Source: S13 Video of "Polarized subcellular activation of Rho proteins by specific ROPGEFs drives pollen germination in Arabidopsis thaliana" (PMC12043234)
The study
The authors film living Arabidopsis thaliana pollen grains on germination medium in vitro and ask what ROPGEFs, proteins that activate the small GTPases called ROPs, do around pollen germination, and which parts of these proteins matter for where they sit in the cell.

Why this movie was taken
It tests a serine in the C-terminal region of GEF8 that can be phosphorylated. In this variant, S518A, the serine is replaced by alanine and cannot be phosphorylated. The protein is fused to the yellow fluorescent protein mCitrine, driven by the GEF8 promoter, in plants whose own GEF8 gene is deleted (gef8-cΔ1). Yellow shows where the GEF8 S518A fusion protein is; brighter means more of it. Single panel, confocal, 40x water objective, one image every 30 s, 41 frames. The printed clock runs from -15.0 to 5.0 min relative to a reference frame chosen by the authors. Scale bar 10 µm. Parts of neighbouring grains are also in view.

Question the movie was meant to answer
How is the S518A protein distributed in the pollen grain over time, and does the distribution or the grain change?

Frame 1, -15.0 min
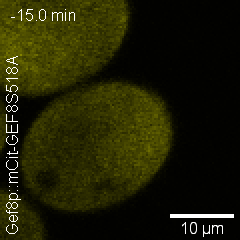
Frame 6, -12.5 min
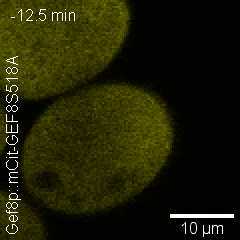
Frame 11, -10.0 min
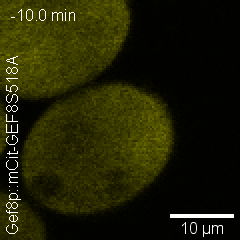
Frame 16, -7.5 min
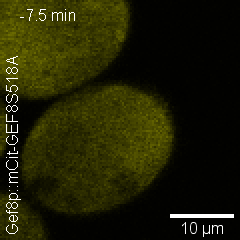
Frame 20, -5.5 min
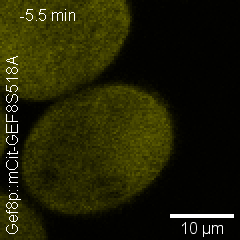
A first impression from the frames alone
Brief thin cortical streak of GEF8 S518A over the future bulge site. At -12.0 min a thin, slightly brighter mCitrine line follows the shoulder for several micrometres. It is sharper than the usual inward-grading signal, weak at -12.5 min and gone by -11.0 min. The notes set it aside as transient, but in hindsight the arc overlies the stretch of wall that becomes the bulge base, not the brightest pole. Weaker brightenings on this shoulder at -2.0 to -1.5 min may be the same thing. The study's wild-type GEF8 rim also brightens in passing phases. My inference is that S518A may still reach the correct membrane site but be held too briefly or weakly, so S518 would affect retention more than site recognition. It is close to pixel noise and is one grain.

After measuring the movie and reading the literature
One-frame GEF8 S518A streak at future germination site
In one image of one pollen grain, a GEF8 protein that cannot be phosphorylated at serine 518 forms a faint thin line at the cell edge about 15 minutes before the tube bulges out there; it resembles a weak, brief version of the normal GEF8 patch, but a chance fluctuation is not excluded and the cause is untested.

Wild-type GEF8 gathers in a thin patch at the edge of a pollen grain some minutes before the tube emerges there. Here the grain carries GEF8 with serine 518 replaced by alanine, which the authors report has largely lost that patch. The first reader noticed one faint line at -12.0 min on the shoulder that later bulges. What follows rests on one frame of one grain; there is no second S518A movie, membrane marker or free-fluorophore control.

The line is visible in frame 7 and not in frames 6 or 8. On the shoulder the rim is 1.17 times the cytoplasm just inside, against 0.93-1.09 in the other 40 frames. The rim rises 9-13% over its neighbouring frames; the rest of the jump is a dip just inside. In a search of clean wall it ranks first on three residual scores. It overlaps the later bulge, to one side. The proposed -12.5, -2.0 and -1.5 min counterparts are not there.

Several results weaken it. A fixed-contour measure gives only an ordinary excursion, and the edge lies slightly further out in that frame. Plain ratio maps rank lower-wall events as high. Scores near 4 also occur in non-polar ROP1 and GEF12, and false rims in the wild-type movie reach 5.8. The events I inspected in those control movies looked like moving edges or noise, not lines.

The positive control works: wild-type GEF8 gives a stronger line, ratio 1.33-1.51 for five frames, with a weaker return near -2.5 min. That is 1 of 5 other movies; the remaining four show no line I can see, but are noisier, so absence is weak evidence.

I put a weak, brief remnant of the ordinary GEF8 accumulation at about even odds, with noise and local cytoplasm or edge movement sharing the rest. Whether serine 518 holds the protein in place rather than guiding it there is untested; poor recruitment would look the same.

The paper reports that 14% of 21 S518A grains still count as polarised, similar to non-polar GEF12, and describes lateral offsets of wild-type patches. Its scoring uses a 15 × 5 µm region and requires more than one time point, so an event this short is left out by rule, and Fig 3E skips this frame. The useful point is narrow: the published measure could not register a one-frame, thin accumulation, and this frame is one candidate. My searches found no such event described.

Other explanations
1) Chance cluster of correlated noise, about 25%. For: one frame, many arcs searched, correlated noise, false rims of z 3.5 here and 5.8 in wild type, similar scores in non-polar proteins. Against: smooth line along the wall, first on three scores in its own movie, at the later bulge.
2) Cytoplasmic streaming, or a small local edge or focus change, about 25%. For: broad cytosolic brightening beside the shoulder, edge 0.3-0.75 px further out, edge-band residual 0.098, inner dip against the neighbouring frames. Against: no whole-image shift; frame 4 has the same edge position without a line.
3) Rim flicker unrelated to the site (part of 1 and 2). For: lower-wall rim ratios as high or higher. Against: those lie beside dark bodies and score lower on absolute rim rise.
4) Site recognition intact with retention lost (the first reader's view), about 10%, a sub-case of the best explanation; no measurement here separates it from poor recruitment.

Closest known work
Nearest: PMC12043234 (source, opened). Same: wild-type GEF8 peripheral accumulation, site, timing (average maximum -11.5 min), lateral offset; 14% of 21 S518A grains still count as polar. Left as new: only the single-frame thin S518A event in one grain, which the paper neither shows nor scores.
PMC3871813 (opened, passages): AtPRK2-RopGEF12 interaction through the GEF C-terminus, conserved C-terminal phosphorylation residues; pollen tubes, no transient rim event before germination.
PMC4404733 (opened, passages): live imaging of ARO1-GFP and actin in germinating Arabidopsis pollen; no ROPGEF in the passages read.
PMC6473103 and PMC7057574 (abstract only): moss PpROP-GEF4 localisation; rice RopGEF genes.

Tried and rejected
First kymographs used a badly centred origin and included neighbour-contact, text and scale-bar sectors, giving false maxima. Plain rim/inner ratio is confounded by dark bodies at the lower wall and does not rank frame 7 first. GEF12 failed the mask; rerun with background subtraction in a check. High-scoring events in GEF12 (frame 12), ROP1 (frame 14) and S518D (frame 33) proved to be moving edges or noise. A deep site region like the authors' gives 1.14 at frame 7 and 1.154 at frame 8, so it does not single out this event. The repeats at -2.0 and -1.5 min were not found. Not run: a formal permutation test of position, and individual inspection of GEF8ΔC frame 28.

